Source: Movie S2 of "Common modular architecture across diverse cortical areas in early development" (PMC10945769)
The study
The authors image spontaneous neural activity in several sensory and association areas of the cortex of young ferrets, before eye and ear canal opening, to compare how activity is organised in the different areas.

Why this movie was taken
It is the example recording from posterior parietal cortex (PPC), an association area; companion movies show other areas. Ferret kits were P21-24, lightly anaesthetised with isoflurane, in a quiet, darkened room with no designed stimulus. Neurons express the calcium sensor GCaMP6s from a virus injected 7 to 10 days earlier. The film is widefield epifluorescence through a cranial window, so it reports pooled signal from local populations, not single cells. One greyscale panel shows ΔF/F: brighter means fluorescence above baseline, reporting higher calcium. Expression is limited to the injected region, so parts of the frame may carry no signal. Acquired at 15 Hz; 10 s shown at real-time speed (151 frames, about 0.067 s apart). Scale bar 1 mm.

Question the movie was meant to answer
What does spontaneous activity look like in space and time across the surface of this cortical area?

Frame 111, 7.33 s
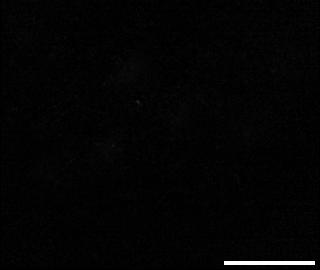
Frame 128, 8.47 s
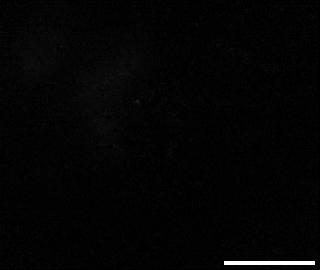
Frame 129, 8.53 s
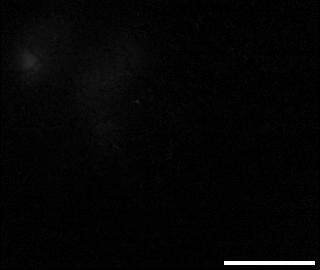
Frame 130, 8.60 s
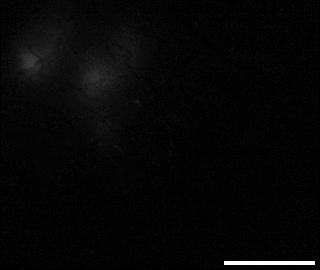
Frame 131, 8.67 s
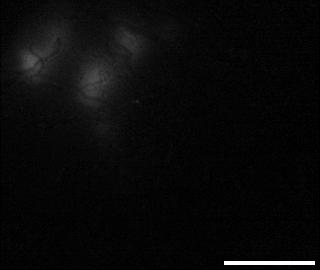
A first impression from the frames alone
Broad weak activation breaks into discrete foci within about 0.2 s, and one early participant loses. Seen: at 8.47 s a diffuse field over 1 mm long carries weak signal. By 8.60 to 8.67 s it has a strong middle focus and a separate upper-end focus, while the lower end, active from the start, barely grows. Established: networks with short-range excitation and wider inhibition can sharpen smooth drive into modules and suppress weaker competitors. Inference: this may be such competition in association cortex, seen from a clean silent baseline that the opening event lacks. GCaMP6s lag or patchy input could mimic it.

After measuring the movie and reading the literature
Faint broad activity sharpens into separate cortical patches
In one spontaneous event in the young ferret's parietal cortex, a faint glow about 1 mm long sharpened within about 0.2 s into two bright patches, while its lower end, among the first places to light up, kept growing but far more slowly; the cause was not tested.

What could not be tested comes first. Nothing here perturbs inhibition, resolves depth or images faster than 15 Hz, and the case is one strip in one event. The pattern is seen; its cause is not.

The last event of this parietal recording starts from near silence. At 8.40 s (frame 127) faint signal appears in the lower and middle parts of a strip about 1 mm long. By 8.47-8.53 s the whole strip glows weakly. The middle jumps at 8.60 s, the upper end at 8.67 s, and the lower end lags.

The early glow is not a dim version of the final picture. Its contrast along the strip is 0.36 and 0.34, where the final pattern dimmed with real noise gives about 0.50. Blurring the final pattern does not reproduce it. Equally faint decay frames keep their contrast, although their pattern correlation drops, so contrast is the firmer evidence. Lower exceeds upper 1.8-fold at frame 128 and is 0.4 of it at frame 134.

The "loser" remains ambiguous. Net of nearby glow it still grows about 2.5-fold. Its drive dips from 4.8 to 1.4 as the middle ignites if the measured halo fraction is subtracted, does not fall at that step if none is, and recovers at the next frame. This neither shows nor excludes suppression. The left domain is focal by frame 129, so the build-up is local.

Flat starts occur in 3 of 12 testable onsets (this one, one PFC, one V1; 3 to 5 by settings), and most patches start more focal than they end. Early ranking is reversed in 15 of 101 focus pairs, in 4 of 9 events, mostly one V1 event; PFC gives none of 14. Both features coincide in two events. This is an occasional route and no property of association cortex.

My reading, at about 45%, is weak fast spread followed by local recurrent amplification. Inhibitory competition (25%), a wave through modules (18%) and deep activity seen through scattering (10%) stay open; fatigue after the opening event may contribute.

The source paper keeps one peak frame per event; the figures viewed plot no onset. The nearest paper I opened shows uniform optogenetic drive becoming modules in V1; another shows shifting modules within V1 events at 50 Hz. What is left as new is one spontaneous parietal example in which early strength does not predict the final winners. The decisive test is many onsets, imaged fast and by depth, with and without local block of inhibition.

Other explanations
1. Competition by lateral inhibition, as the first reader proposed (about 25%, raised after the check). For: the broad start, the rank reversal, and the dip in the lower end's halo-corrected rate from 4.8 to 1.4 at f128-130. Against: the dip is absent without halo subtraction (3.4 then 4.8), starts at f129 before the middle's jump, is followed by recovery to 4.1 at f131, and deepens simply by subtracting more halo. Undecided.
2. Sequential recruitment or a wave through modules, with no sharpening of one drive (about 18%). For: staggered onsets; in V1 only 6.9% of events are static and a median 32% fit linear waves, 32 mm/s; rank reversals also occur in V1 events here. Against: early frames are flatter than the final pattern, while most onsets start patchier. A wave crossing within one 67 ms frame could look flat, and 15 Hz cannot exclude it.
3. Depth or neuropil: early deep activity looks broad (about 10%). For: light from deep sources spreads over millimetres (PMC7647397). Against: a blurred copy of the final pattern fails; a separate deep pattern stays possible.
4. Indicator nonlinearity alone (about 2%): a shared monotone response with shared timing cannot reverse ranks (inference). Site-specific gain could contribute.
5. Refractoriness or residual calcium (modifier): growth falls with opening-event signal (rho -0.34) and residual baseline (rho -0.52), 112 spatially dependent samples. Yet the upper end was as active earlier (166 against 155 at f18) and grew most.
6. Compression or noise: unlikely. Decay frames at means of 3-10 levels keep CV 0.35-0.39; but their correlation with the bright pattern falls to 0.92-0.72, so the CV, not the correlation, carries the flatness claim.

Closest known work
PMC11109213 (opened in part): the nearest. Same: ferret before eye opening, widefield GCaMP, unstructured drive becoming spaced modules (modularity 0.04 before stimulus, 0.12 evoked), single-trial time series in its Fig. 2d, which I could not view. Differs: V1, optogenetic drive; it says its imaging cannot settle timescales.
PMC12160389 (opened in part): within-event shifts over tens of ms, events starting in a subset and spreading. Differs: V1, GCaMP8m at 50 Hz; many single frames are modular; no flat stage or losing site in the parts read.
PMC10945769 (source, opened): event frames only.
PMC7647397 (passages): scattering caveat.
PMC11795307 and PMC7835516 (not opened; abstract openings only).
Left as new: one spontaneous, association-cortex example with a flat start and a reversal of early and final strength.

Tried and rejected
Scaled-down final pattern plus noise: rejected by CV. Defocused final pattern: fails. Compression flattening: decay frames keep CV. Lower end as pure halo: it stands above flanks and ring in every event frame. Flat start as a general rule: 3 of 12 events.
My earlier statement that the lower end is not suppressed: withdrawn, since it depends on halo subtraction. My earlier denominator of 13 events: corrected to 12 testable of 14 tried.
First rank-reversal test missed the target case and was discarded; the ROI version finds it.
Searches 19, 20 and 33 for diffuse-to-modular sharpening within spontaneous events returned nothing beyond the papers named.

